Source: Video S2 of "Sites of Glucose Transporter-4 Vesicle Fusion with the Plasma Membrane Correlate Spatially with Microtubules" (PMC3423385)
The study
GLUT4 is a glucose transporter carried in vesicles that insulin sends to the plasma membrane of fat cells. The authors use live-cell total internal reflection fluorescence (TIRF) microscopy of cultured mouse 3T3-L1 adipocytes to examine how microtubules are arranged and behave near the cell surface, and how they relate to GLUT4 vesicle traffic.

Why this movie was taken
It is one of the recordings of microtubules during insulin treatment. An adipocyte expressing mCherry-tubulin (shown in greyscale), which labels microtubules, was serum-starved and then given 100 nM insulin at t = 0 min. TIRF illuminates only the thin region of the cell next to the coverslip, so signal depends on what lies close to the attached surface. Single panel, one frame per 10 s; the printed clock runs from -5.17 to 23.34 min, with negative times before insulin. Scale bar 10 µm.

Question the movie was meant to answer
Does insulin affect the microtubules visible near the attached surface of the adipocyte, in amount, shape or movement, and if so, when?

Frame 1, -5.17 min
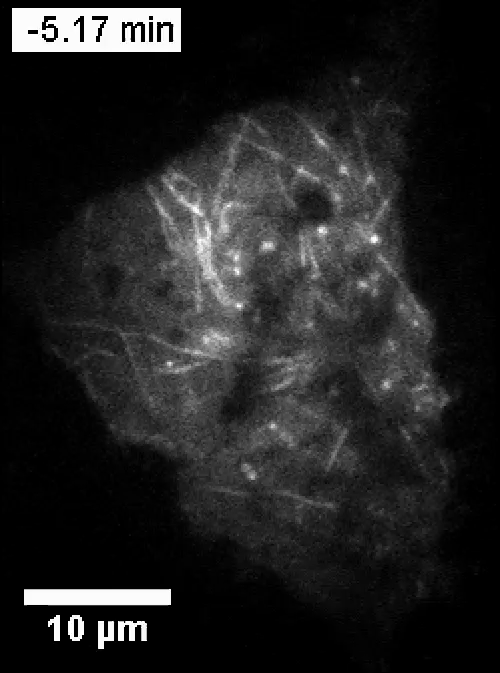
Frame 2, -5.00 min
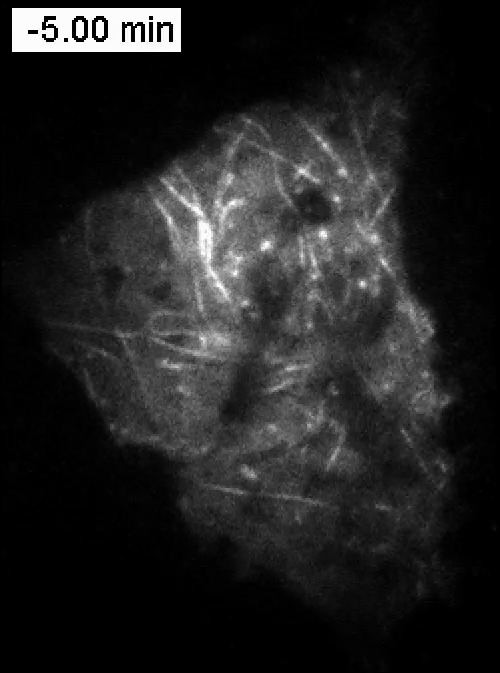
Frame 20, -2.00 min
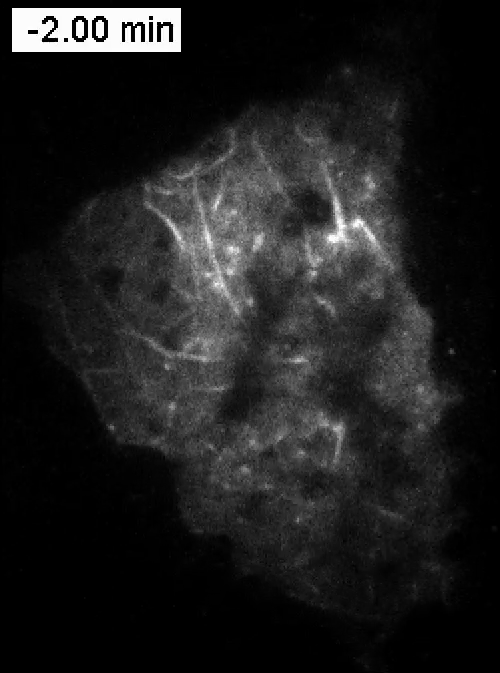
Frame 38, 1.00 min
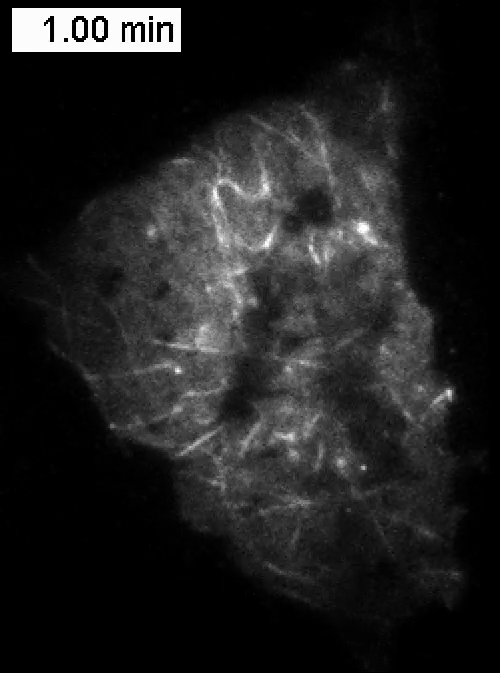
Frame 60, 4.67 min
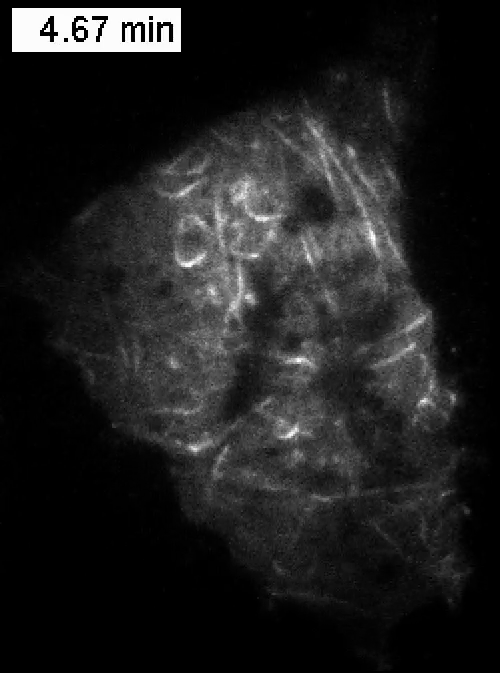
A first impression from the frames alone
The inward-pointing comb of microtubules reuses a site already occupied before insulin. Seen: one or two short, inward-pointing filaments occupy this place before insulin (frames 1-30). One or two are there in 38-59, a longer set in 64-79, several side by side in 101-123, a comb in 128-133, and a bright fan in 139-172. Orientation and location recur although members are replaced. The notes describe the pair, comb and fan separately and do not treat them as one recurring site. Inference: insulin-era gain here may be recruitment at a pre-existing site, through repeated nucleation, capture or a membrane slope that guides filaments down to the cortex. The nearly perpendicular arrangement to the arched filament also raises the possibility of branching or capture from its side. Geometry alone is a serious alternative, because any microtubule descending at this rim would be seen as a short inward segment.

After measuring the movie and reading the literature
Microtubule comb fills a pre-existing visible window
In one fat cell, the row of short microtubules that builds up beside a dark droplet-like spot after insulin appears at, and just beside, a place where one or two similarly pointed microtubules were visible before insulin, and they show up where the unlabelled-looking background is bright, as expected if the cell's shape decides where microtubules can be seen.

What is missing comes first. Membrane height, filament tilt and growth direction could not be measured, and the finding is one site in one cell; none of four other movies shows the comb.

Seen: just inward of a dark, droplet-like spot, at least one inward-pointing microtubule is present in 26 of 31 frames before insulin and in 127 of 128 later frames counted, with the median rising from one to three. One of 24 rim positions is occupied in 77% of pre-insulin frames; the next reaches 32%. So the place was occupied early, as the first reader said.

'Reuse' must be narrowed. Only one of the three positions later covered by the comb was well occupied before insulin. Much of the late comb fills its neighbours, and the original position then loses signal. Nor does insulin favour the place: microtubule density rises about 3.2-fold here and about 3.2-fold across the cell. The claim that members are replaced is also unproven for one filament, whose trace is found in 170 of 172 frames; it looks like a single filament through insulin up to frame 54, with possible swaps later. Such traces are uncommon but not unique.

Branching from the arched filament did not make the founding teeth. The arch is sustained only from frame 80, 79 frames after teeth are first seen, and it extends across teeth already there. Late teeth touching the arch are not excluded.

The geometric explanation got a further test. If the cell's shape decides what is visible, teeth should show where the background is bright. Measured against background with filaments masked out, they do: r = 0.77 to 0.97 in six of seven periods, at or above the 94th percentile of placements elsewhere. The seventh, frames 54-60, gives 0.45 and is unremarkable. The recurring gap in visibility sits near a background minimum, although gaps of that size are common in controls. A straight line fading and recovering in frames 62-80 fits a filament leaving and re-entering the layer, but background beside it is nearly flat. Outward continuations beat controls in only two of four periods. I put geometry at 75%. The cause remains inferred, since bright background could mean more cytoplasm.

The paper's Fig 3A uses this cell and traces a short segment below the dark spot already at 0 min, without comment. Its text notes fixed places of visibility in another movie. What is left as new is small: a specific case, with counts, showing that this post-insulin comb forms at and beside an already visible window. Two-wavelength TIRF height mapping and faster plus-end imaging would settle it.

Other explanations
1) Long-lived founding microtubule that newcomers bundle with or follow. For: 170/172-frame trace, smooth up to frame 54 through insulin; side-by-side pair at 56-60. Against: three possible swaps; other teeth start at new positions (288, 301, 361). Not tested: tip growth along an existing filament (10 s frames too slow). About 12%.
2) Repeated nucleation or capture at the site or droplet edge. For: teeth begin just inward of the droplets and recur. Against: relative gain no greater than the cell's. Not tested: EB3, gamma-tubulin. About 8%.
3) Branching or side capture from the arch. Against, for founding teeth: they precede the arch by 79 frames and the arch extends across teeth already present; teeth remain when it fades. Late teeth meeting the arch (139-147) not excluded. About 3%.
4) Chance choice of a busy spot. For: chosen by eye, and pre and late density correlate over the cell (r=0.38). Against: 99th percentile. About 2%.

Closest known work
Nearest, opened: PMC3423385, the source. Same: this cell, the density rise, and fixed places of visibility (another movie). New: that the comb in S2 lies at a place occupied before insulin, that its relative gain equals the cell's, and that tooth visibility follows the background. PMC4790857 (passages opened): stationary pinning points on microtubules in LLC-PK1 cells, typically under 1 min and about bending. PMC4595625 (passages opened): two-wavelength TIRF height maps of microtubules, the method that could settle this; no adipocytes or insulin in the passages read. Not opened: PMC10171867, PMC9527339, PMC6959992. No search result described this site.

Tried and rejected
Arch as source of founding teeth: rejected by timing. Special relative gain: rejected. Equal occupancy along the rim: rejected. All members replaced: not shown for one of them. Exact reuse of the same rim position: only partly, since the late comb largely fills neighbours empty or nearly empty before. Unique persistence: rejected; 31 of 109 S3 seeds also last to the end. Gap size as evidence for a dip: rejected, within controls; correlation with background was the better test. Droplet drift as cause of sideways movement: rejected. First S3 survey failed on unskipped focus-loss frames and was rerun.

